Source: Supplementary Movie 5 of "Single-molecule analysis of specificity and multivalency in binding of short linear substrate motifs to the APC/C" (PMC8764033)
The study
The authors tether purified budding yeast proteins to passivated glass and use TIRF microscopy to follow single fluorescent ligands, testing how substrate motifs interact with the APC/C, a mitotic ubiquitin ligase, and its activators Cdc20 and Cdh1.

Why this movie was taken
It is one of a set of initial tests of the assay with different tethered proteins. No cells are present. The glass carries yeast APC/C activated with Cdc20, held by an antibody to the Strep-Tag II on the activator. The APC/C is also GFP-tagged, but GFP is not the signal filmed. The free ligand is a Cy5-labelled peptide of the D box (a degradation motif) from the yeast protein Hsl1. Signal is Cy5 fluorescence near the glass, in greyscale; single panel, 300 × 300 pixels, 100 frames. The movie description gives a 60 ms imaging interval (about 6 s in all), played at 10 fps; the figure legend says 100 ms, so timing is uncertain. No scale bar or clock.

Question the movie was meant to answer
Does the peptide interact detectably with surface-held APC/C-Cdc20, and if so, how long do individual signals last?

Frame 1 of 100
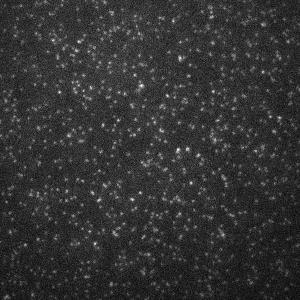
The APC/C is the ubiquitin ligase that marks securin and mitotic cyclins for destruction, driving cells through anaphase and out of mitosis. Its activator Cdc20 recruits substrates through short motifs; in structural work, the D box lies between the activator's WD40 propeller and the core subunit Apc10 (Doc1 in yeast), so the two form a shared pocket. Single motifs generally bind weakly, and substrates often combine several to stay long enough for ubiquitination. Here the Hsl1 D box is isolated on a Cy5-labelled peptide, to test whether this one contact is detectable and how long it lasts.

Free peptide diffuses too fast to form a sharp spot, so it should add only to the diffuse haze, whereas a peptide held near the glass concentrates its light in one place. Hundreds of discrete Cy5 spots already stand out, so many peptides are held at the surface, consistent with occupied APC/C-Cdc20 complexes. Empty complexes are invisible, so occupancy cannot be judged. The few brighter spots are probably neighbouring peptides that cannot be resolved, or small aggregates; uneven illumination may also contribute. One frame cannot separate specific binding from peptide stuck to glass, nor show how long any peptide stays.

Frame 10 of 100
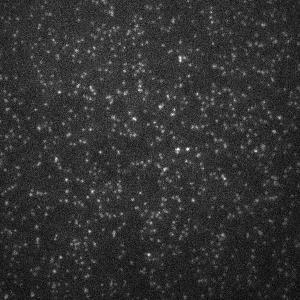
The D box peptides are exchanging between solution and the surface, although most sites stay lit through this nine-interval window (about 0.5 s at 60 ms per frame, 0.9 s at 100 ms). Roughly a third of the brighter sites from frame 1 are dark by frame 10, others have lit at new positions, and the total changes little, so arrivals nearly balance losses. Bleaching alone would thin the population; fresh peptide is probably replacing what leaves. The other two-thirds still show a spot at the same place, far more than chance overlap would give, so a typical occupied site holds its dye for many frames. That suits this motif: the Hsl1 D box was the tightest natural one tested on Cdc20 in one study, and Apc10 is thought to strengthen the grip (PMC12401543).

One member of a bright central pair is lit through frame 6, very dim in 7, then lit again at the same position from 8. A new peptide may have bound the same APC/C-Cdc20, but so short a gap fits a Cy5 blink at least as well. Persistent sites could be long binding, rapid rebinding, closely spaced complexes or peptide stuck to glass. Turnover shows that binding is reversible; specificity still needs a comparison without APC/C.

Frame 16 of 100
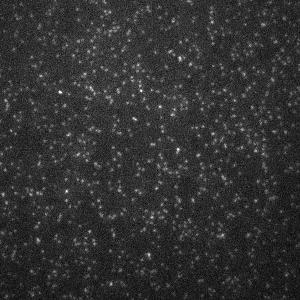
The peptides keep exchanging at steady state, and consecutive frames now show how some stays end. One member of the bright central pair holds its place from frame 10 to 13, is slightly dimmer in 14 and is gone by 15, while its neighbour stays lit. Another bright spot, lower and to the left, also lasts several frames, fades at 14 and then disappears. Both were already lit when this window opened, so about 0.2–0.4 s is only a minimum for them.

Such abrupt losses fit a single peptide slipping out of its pocket; bleaching or blinking of one Cy5 would look the same. Overall density holds, so new binding probably keeps refilling the population. Spots stay put while lit, as expected for a tethered receptor. Well over half of the lit sites, including the remaining pair member, outlast the whole window, too many to be rare exceptions; they could be bound, refilled or stuck peptide. Many faint spots change within a frame or two, too near the noise to time by eye.

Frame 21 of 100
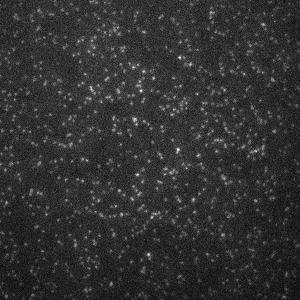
The peptides are still exchanging at steady state, each leaving on its own schedule as expected of independent complexes. One bright spot left of centre holds from frame 16 to 19 and is nearly gone in 20, so that peptide stayed at least four frames (roughly 0.2–0.4 s). Meanwhile, a site just below centre, already lit at the start, about doubles in brightness by 19–20, probably because a second peptide binds so close that the two cannot be resolved.

Two other sites lose signal in steps. A bright spot toward the upper left keeps most of its signal through frame 20 and falls to about half in 21. Another, above centre and slightly to its right, weakens in 20 and is about half as bright by 21, yet stays lit. A loss of half suggests two dyes at one unresolved spot, probably on adjacent APC/C-Cdc20 complexes, with one released or bleached and the other still held. Reading such a drop as an empty site would shorten the apparent stay, and reading the pair as one peptide would lengthen it. Many other sites persist throughout, and their cause remains unresolved.

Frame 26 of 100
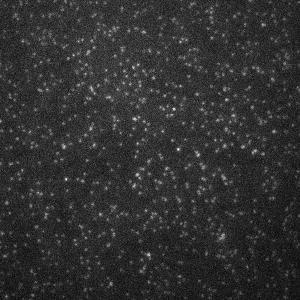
The D box peptides are still exchanging, with extra peptides joining sites that are already occupied. Two sites below centre, dimly lit beforehand, more than double in frame 23, weaken in 24 and are back near their earlier level by 26. An additional peptide probably bound at each for about three frames (roughly 0.2–0.3 s), unresolved from one already there. Stays of a single frame lie at the sampling limit, so still shorter ones would be blurred or missed.

Other dyes stay far longer: a bright spot above and right of centre, lit without a break since frame 1, lasts to 25 and is nearly gone by 26 (at least 1.4–2.4 s). Near the centre, one spot is lit in 24–25 and dims just as a close neighbour brightens in 26; they are probably separate complexes, not one moving peptide. The persistent bright site just right of centre loses its adjoining signal and becomes compact by 26, as expected if a nearby peptide left or went dark. The total number of lit sites has slipped only slightly since frame 1, though the brightest have thinned more, perhaps through early bleaching. Such a wide spread of stays is expected for random release, but blinking and sticking could also contribute.

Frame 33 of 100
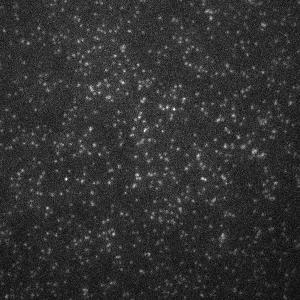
The D box peptides keep exchanging while the number of occupied sites stays roughly constant, and several bright sites now lose only part of their signal. The persistent site just right of centre is bright through frame 27, drops in 28 to about half and then holds that level. A single step to a steady half is what two unresolved dyes would give when one peptide leaves or bleaches and the other, perhaps on a neighbouring APC/C-Cdc20, stays. A bright spot near the lower edge steps down by about a third in 29 in the same way, without going dark.

Binding shows the reverse. Near the centre, a site that lit in 26 almost doubles in frame 30 and falls back over 33–34, probably a second peptide held for three or four frames (roughly 0.2–0.4 s) beside the first. Two bright sites, one above centre and one to its lower left, outlast the whole interval (at least 0.4–0.7 s), as do many dimmer ones. Long signals are therefore common, and crowding as well as stuck peptide could lengthen the measured average dwell.

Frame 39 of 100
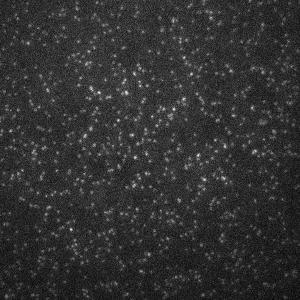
The D box peptides are still exchanging near steady state, and one long-lit site now goes dark while another remains. The site to the lower left is lit through frame 38 and gone in 39. It had not been dark since frame 1, so it was occupied for at least 37 intervals (about 2.2–3.7 s), though it spent frames 12–22 at roughly half its later brightness. More than one peptide therefore probably contributed in turn or together. The site above centre is still bright. The loss argues against a permanently emitting contaminant, but bleaching of stuck peptide could end the same way as release from Cdc20–Apc10, so a late disappearance is not proof of binding.

Shorter changes continue around it. A bright spot near the centre holds through 36 and drops to a little over half by 37, again as if one of two peptides left. Below centre, another brightens in 38 and stays lit in 39, probably a newly bound peptide, while one site flares mainly in 37. Overall density shows no clear decline in this interval, so fresh peptide from solution probably still replaces what is released or bleached.

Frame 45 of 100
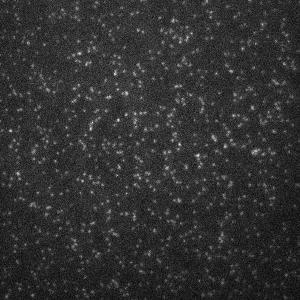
The D box peptides keep exchanging, and several sites lose signal at staggered times, as expected if each APC/C-Cdc20 releases its peptide independently. A bright spot toward the lower left is strongest in frame 40, dims over 42–43 and is faint by 44. One just below and left of centre lasts through 42 and drops to about half in 43, and the long-lit one above and right of centre holds through 43 and is down to about half by 45. The last two stay lit, so probably only one of two unresolved peptides left or bleached at each. Binding continues alongside: a site to the right of centre lights in 42 and is still lit in 45 (at least 0.2–0.3 s), while another above centre flares mainly in 40.

Many sites, including one above and left of centre, stay lit throughout. Overall density is similar, but fresh peptide can replace bleached as well as released molecules, so a steady count does not show that losses are mostly release. Checking whether dwell times change with laser power would help separate the two.

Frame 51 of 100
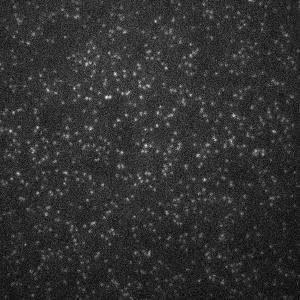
The D box peptides are still exchanging near steady state halfway through the movie. The number of lit sites is down by less than a tenth from the opening frames and has been nearly level since about frame 25; the brightest, probably multiply occupied or overlapping, have thinned more. Above and left of centre, one site stays lit throughout (about 0.4–0.6 s over these six intervals), while just below it a closely spaced pair, already lit, brightens from frame 48 and is strong by 51. The pair probably marks neighbouring APC/C-Cdc20 complexes that have gained further peptide, although recovery of dim dyes could look similar. Further down on the left, a short arc of signals around one site fades by 48 and leaves a compact spot that keeps its brightness; its neighbours evidently left or went dark separately.

Near the centre, another site becomes visible around 48 and is bright in 50–51, so binding continues. Sustained arrivals suggest the tethered receptor still accepts ligand and has not been bleached out of view, but they cannot tell complex from sticky glass.

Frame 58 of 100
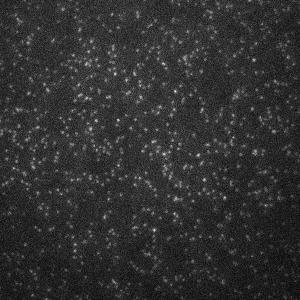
The D box peptides are still exchanging at steady state, and the newly bright pair above and left of centre soon falls back. It is strong in frames 51–52 and down to about half by 55, but it never goes dark, and it brightens only slightly in 57 before dimming again by 58. Extra peptides probably left or bleached while others stayed on the same or neighbouring complexes; because the members overlap, their exits cannot be timed separately. Small swings while a site remains lit are not evidence of release and rebinding.

The site just above this pair still stays lit, now for at least 13 intervals since frame 45 (about 0.8–1.3 s). It could be slow release, repeated refilling or stuck peptide. Elsewhere, a dimly lit site above and slightly right of centre roughly doubles over 53–54 and is still bright in 58, so a second peptide has probably been held there for at least four intervals (about 0.2–0.4 s). Another site well below centre brightens from 57 and is strong by 58. Overall density holds, so continued arrival probably balances release and bleaching.

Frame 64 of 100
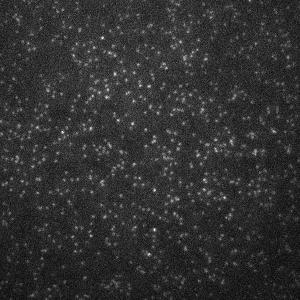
The D box peptides are still exchanging at steady state, with brief and long occupancies side by side. The site well below centre that brightened by frame 58 stays bright through 64, so something has held its dye there for at least six intervals (about 0.4–0.6 s). To the left of centre, another site strengthens by 59–60 and remains lit to 64, probably a newly bound peptide. Near the centre, by contrast, a bright signal in 58 drops to under half by 59.

The site above and slightly right of centre stays bright through 62, then falls in 63 to about half and holds there in 64. Counting from its brightening at frame 54, the extra dye was kept for about nine frames (roughly 0.5–0.9 s) before release or bleaching, while a dimmer one remains. That is an ordered gain and loss at one place, with no dark gap between. A persistent site above and left of centre dips in 62 without clearly going dark, so that change alone is not evidence of release. Overall density holds, which still suggests that arrivals replace losses.

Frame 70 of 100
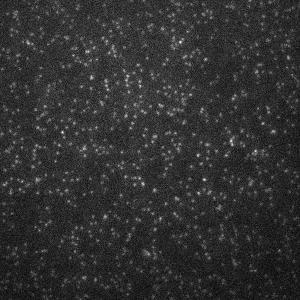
The D box peptides are still exchanging at steady state, and two neighbouring sites just left of centre show short additional visits from start to finish. Both are moderately lit beforehand, brighten in frame 67, stay bright in 68 and return to about their earlier level by 69–70, so each probably gained one more peptide for about two frames (roughly 0.1–0.2 s) next to one that stayed. Their near-simultaneous exit need not mean cooperation; with hundreds of independent complexes, such coincidences are expected.

The site well below centre stays bright through 66 and drops by 67 to about the dim level it had before 58. Counting from 58, the extra dye was held for at least eight intervals (about 0.5–0.8 s) before release or bleaching; the weak signal still there in 70 probably belongs to another dye that never left. Below and left of centre, a small cluster strengthens by 65–66 and persists in part to 70, probably several nearby APC/C-Cdc20 complexes occupied together. Another site high above centre stays bright from 65 to 70. Overall density still holds.

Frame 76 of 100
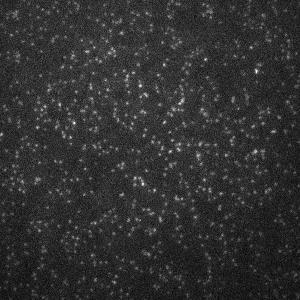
The D box peptides are still exchanging at steady state, and the site high above centre now loses much of its signal after a long bright spell. It holds through frame 74, weakens slightly in 75 and falls to about half by 76, close to its level before it brightened. Counting from 65, the extra dye was retained for about ten intervals (roughly 0.6–1.0 s) while a dimmer one probably remained. Release or bleaching could each end it this way.

Above and left of centre, a shorter change peaks in 74: a lit site brightens in 73 and fades gradually over 75–76, probably a peptide held for a few frames. Further left, another site, lit earlier, is stronger by 74 and brightest in 76, while one far to the right of centre strengthens by 75–76; both probably gained peptide. A long-lit site left of centre drops to about half in 73. Overall density still holds. This mix of short and much longer stays could come from random release at one rate, but a separate stuck population would also stretch the tail; the distribution of many dwell times is needed to tell.

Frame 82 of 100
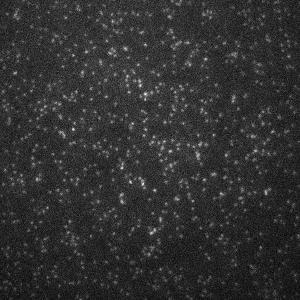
The D box peptides are still exchanging at steady state, and the site far to the right of centre now loses the signal it had gained. Already lit before, it strengthened by 75–76, stays bright through 79, weakens in 80 and falls in steps to well under half by 82. The additional dye was held for roughly five frames (about 0.3–0.5 s) before release or bleaching, and a second loss probably followed close behind.

Left of centre, a bright site is joined in 78 by a second signal just below it. The upper one then fades, leaving mainly the lower one by 82. Because both are lit together for a time, these are probably neighbouring APC/C-Cdc20 complexes filled separately, not one peptide sliding. Near the centre, another site stays lit throughout: it dips by about a fifth in 77–78, is bright in 79–81 and drops to about 60% in 82. The dip is too shallow to count as a departure, and the later drop looks like the loss of one dye among two. Overall density shows no clear fall, so arrivals probably still offset losses.

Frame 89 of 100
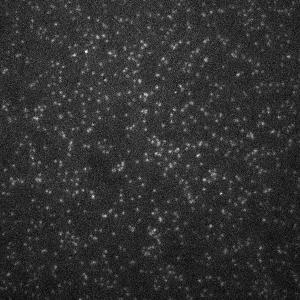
The D box peptides are still exchanging at steady state, and the persistent site above and slightly left of centre stays lit throughout. It is strongest in frames 83–84 and about a fifth dimmer from 85 to 89. So small a change is less than the usual step for one dye, so it need not mean that any peptide left. Larger steps elsewhere suggest that more than one dye often shares a site, and such overlap could make some apparent long stays a sum of shorter ones.

Around it, turnover stays fast. Two bright sites below and left of centre lose about a third to a half of their signal by 83, and another further left fades over 83–85. Higher up on the left, a moderately lit site about doubles by 87 and holds to 89 (at least 0.1–0.2 s), probably new binding beside a dye already there, while a site nearer the persistent one is lit through 88 and mostly lost in 89. Overall density looks unchanged, so binding has not visibly run down this late in the movie.

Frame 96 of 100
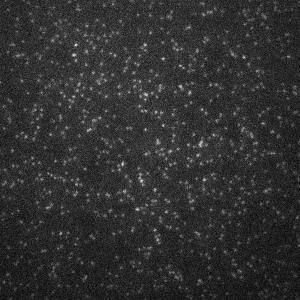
The D box peptides are still exchanging at steady state, and the very bright site toward the upper left now falls back. It holds through frame 93 and drops in 94 to about half, its level before it brightened, so counting from 87 the extra dye was held for at least six intervals (about 0.4–0.6 s) before release or bleaching while another stayed. Below centre, a moderately lit site brightens by 91 and stays bright to 96, probably a new peptide held for at least five intervals (0.3–0.5 s). Nearby, a close cluster strengthens by 93–94 and remains to 96, while a pair to its upper left is brightest in 95.

The persistent site above and slightly left of centre is still lit. Overall density shows no clear fall, so arrivals probably still offset losses near the end of the movie. Reversible contacts ranging from a frame or two to a second or more fit one motif gripping without help from others, but whether they belong to APC/C-Cdc20 still depends on a surface without the activated complex.

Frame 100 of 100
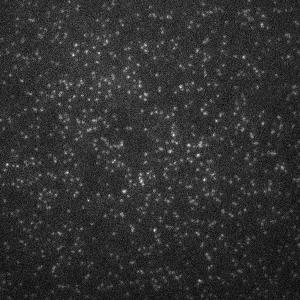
The D box peptides are still exchanging at steady state as the movie ends. Two sites bright in frame 96, one just above centre and one to its lower left, lose much of their signal over 97–98, consistent with release or bleaching. The site just right of centre that had been bright early in the movie and half as bright since 28 also goes dark in 97. Right of the first, a site strengthens and is bright in 100, and another below and left of centre brightens steadily from 96; both probably gained peptide. A site at the far left lights in 99–100. These last visits are cut off by the end of recording, so their lengths are minimums.

The cluster below centre remains lit, as does the persistent site above and slightly left of centre, occupied without a break since it lit in frame 72 (at least 1.7–2.8 s). Overall, Cy5 peptide is clearly detectable at the APC/C-Cdc20 surface. Of clear new arrivals across the movie, about half are gone after three or four frames (roughly 0.2–0.4 s), yet a quarter last beyond ten (0.6–1.0 s). Such reversible contact suits a lone motif, with several motifs together probably prolonging engagement. This movie alone cannot establish specificity, or separate release from bleaching.

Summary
APC/C-Cdc20 captures mitotic substrates through short motifs. In structural work, the D box sits between Cdc20 and Apc10 (Doc1 in yeast). Here that contact is isolated: an Hsl1 D box peptide becomes a sharp Cy5 spot when held near the glass, while free peptide should add only haze.

Hundreds of peptides are held from frame 1. By frame 10 (about 0.5–0.9 s) roughly a third of the brighter sites have gone dark and others have lit, and this exchange continues to frame 100 (about 6 s at 60 ms per frame, 10 s at 100 ms). The number of lit sites slips by less than a tenth, mostly before frame 30, and is then nearly level, so arrivals roughly balance release plus bleaching. The brightest sites thin more. Many of these drop to about half their brightness and hold there, as if two unresolved peptides became one. Spots keep their positions while lit, as expected for tethered receptors. This is reversible binding near steady state; the Hsl1 D box is a comparatively tight one (PMC12401543), and in a real substrate several motifs can combine to lengthen engagement.

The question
Yes, the interaction is clearly detectable (frames 1, 26, 51, 76 and 100). Of clear new arrivals, about a fifth are gone after one frame, half after three or four (roughly 0.2–0.4 s), a quarter last beyond ten (0.6–1.0 s) and about one in six beyond twenty (1.2–2.0 s). About a tenth of the brighter sites lit in frame 1 never go dark. These are times for lit sites: stays below one frame are poorly resolved, long ones may include rebinding, overlapping dyes or stuck peptide, and bleaching and blinking can mimic release.

This movie cannot show how much binding is specific, but its companions help. On APC/C without activator, the same peptide gives only scattered spots, about 85% gone after one 32 ms frame. A mutant D box on the Cdh1 propeller leaves about ten spots per frame, several of them long-lived. If conditions were comparable, most lasting signals here need the activator and an intact motif, and some long ones are stuck peptide.

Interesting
A site to the right of and just below centre is lit in all 100 frames, so its presence in frames 1, 26, 51, 76 and 100 is persistence, not repeated return. Across the field, places that go dark for several frames show no clear excess of relighting over nearby ground. If most complexes are empty at any moment, each would rarely be seen twice; bleaching of stuck peptide would look similar. Matching positions to GFP, and competing with unlabelled D box, would test it.

Stays differ widely, with many short and a long tail. The tether grips Cdc20, so some sites might carry Cdc20 without APC/C and lack the Apc10 half of the pocket. This is speculative. Comparing dwell times at GFP-positive and GFP-negative sites, and with Cdc20 alone, would test it. The activator may matter too: in the companion APC/C-Cdh1 movie, filmed every 5 s, half of new arrivals are gone only after about five frames, some 25 s.

Neighbouring sites sometimes light as close pairs, such as the pair strong in frame 51 that dims to about half by 55 without going dark. At this density about one spot in ten should overlap another by chance, so crowding is most likely, though a bivalent antibody might hold two activators. Lower tether density and GFP bleaching-step counts would distinguish these.

